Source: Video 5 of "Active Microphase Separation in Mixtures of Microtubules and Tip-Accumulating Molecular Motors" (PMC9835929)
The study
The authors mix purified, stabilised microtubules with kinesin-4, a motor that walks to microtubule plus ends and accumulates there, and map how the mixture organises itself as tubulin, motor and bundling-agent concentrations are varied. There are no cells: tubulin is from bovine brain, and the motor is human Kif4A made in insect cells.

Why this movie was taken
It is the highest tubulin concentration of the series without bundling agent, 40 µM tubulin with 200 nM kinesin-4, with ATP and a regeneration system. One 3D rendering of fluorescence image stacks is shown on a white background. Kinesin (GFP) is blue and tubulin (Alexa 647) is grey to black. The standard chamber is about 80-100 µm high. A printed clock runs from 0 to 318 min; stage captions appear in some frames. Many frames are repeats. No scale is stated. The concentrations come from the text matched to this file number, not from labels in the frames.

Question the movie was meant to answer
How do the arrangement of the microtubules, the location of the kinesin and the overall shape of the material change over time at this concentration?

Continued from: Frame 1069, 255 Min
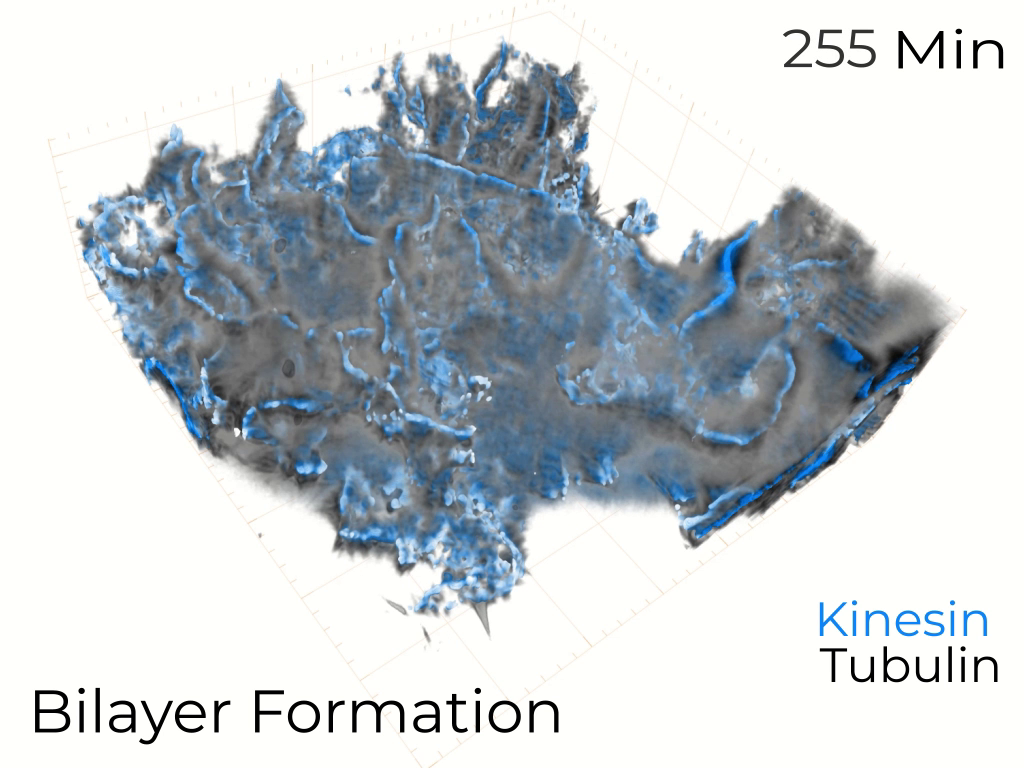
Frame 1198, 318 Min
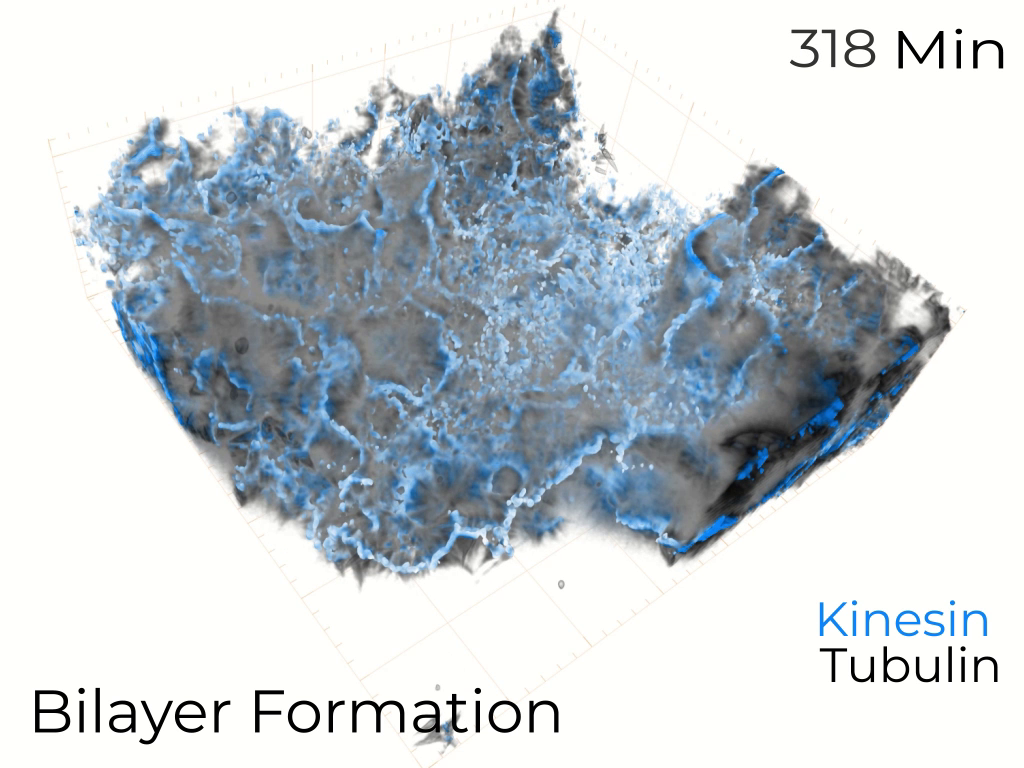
The plus-end-rich sheets are now linking into a branched, foam-like network while the material keeps tearing and rejoining. On the lobe across the notch, the curved kinesin line breaks at its bend by about 275 min, becomes a forked ridge by 297 min, and largely fades by 318 min as dense microtubules spread beside it, so such junctions are not permanent. Along the near margin, the frayed bulge is drawn in between 266 and 287 min, and short segments join into a long, winding kinesin ridge extending toward that lobe. Microtubules flank many ridges, as expected for bilayers with motors holding opposing plus ends together; forks may be junctions between sheets. So the bulge's earlier fraying was not one-way breakdown. Overall the outline widens by a few percent rather than contracting, perhaps partly because material enters the imaged volume.

Beside the notch, however, kinesin breaks into a fine, perforated lacework, mostly between 277 and 308 min. Tension may be shredding the sheet there, or thinning tubulin may be revealing small clusters. Uniform tubulin bleaching is unlikely to be the whole cause, because microtubules around the kinesin bands at the near boundary look denser. Whether the ridges enclose compartments needs a section.

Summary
Kinesin-4 walks to microtubule plus ends and lingers there. Elsewhere, Kif4A alone did not bundle microtubules with ATP, but motor-crowded ends could slide along another filament and stall at its end (PMC6200392), so motors may gather and hold plus ends. At 0 min the microtubules formed a continuous, aligned array with no distinct motor clusters. They coarsened in place for about 40 min, then retreated and tore from about 55 min, fastest between 83 and 100 min. At 100 min, sections showed branching kinesin domains fringed by microtubules. Between 113 and 160 min these apparently merged into a folded, incomplete shell: a kinesin ribbon lined a paler interior, with microtubules standing outside. Plus ends therefore probably faced inward. Contraction then stopped. Kinesin-rich patches opened from about 187 min, and after about 207 min the margin roughened and kinesin ridges flanked by microtubules appeared, as expected where plus-end faces zip together. Sections at 240 min showed that this was local, with much of the lining still open around lumens. By 318 min ridges had joined into a branched network, while other regions were torn or perforated and some junctions had already faded. Some material probably crossed the imaged boundary.

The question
The movie answers this partly. Clearly, an aligned array becomes a torn, contracting network (0-100 min), then a folded, kinesin-lined shell (160 min sections), then a rough, ridged material (226-318 min). The projected outline loses about a quarter of its area by 100 min and about 30% by 160 min, stays level to about 207 min, then grows back by 11-14% by 318 min; the oblique view and drift across the boundary make these approximate. Kinesin changes from diffuse signal to clusters, continuous ribbons and branching ridges, while many microtubules become fringes beside it. The monolayer is well supported by the 60 µm section at 160 min. Bilayers are plausible at 226-318 min, but folded or obliquely cut monolayers could look similar, and no section was shown after 240 min. Polarity is unlabelled, so sorting is inferred. One concentration, without a motor-free or ATP-free control, cannot establish concentration dependence or cause.

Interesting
1. The 160 min shell has its kinesin face inside and its microtubule fringe outside. Another sample of this study (Video 4) contracts into a slab that also becomes kinesin-rich inside and microtubule-fringed outside, so chance enclosure is less likely; splayed minus ends may favour this arrangement. The geometry is fairly certain; the cause is a guess. Polarity-marked microtubules and different filament lengths would test it.

2. The margin smooths until about 201 min, then roughens from about 207 min as ridges appear and the outline starts to grow. Zipping may release exposed plus-end faces but buckle the remaining sheet. The reversal is clear; the link is moderately likely. In Video 4 the smooth surface also roughens into microtubule-filled, kinesin-edged pits, so inward folding may come first. Tracking opposing faces in frequent sections, or washing out ATP at about 190 min, could test whether motor activity is needed.

3. Near the notch, kinesin becomes perforated lacework mainly between 277 and 308 min, while ridges elsewhere join. Tension may shred poorly supported sheet, but fading or thinning tubulin could unmask clusters. My confidence in tearing is low to moderate. Late sections, reduced illumination and laser cuts measuring recoil would help.

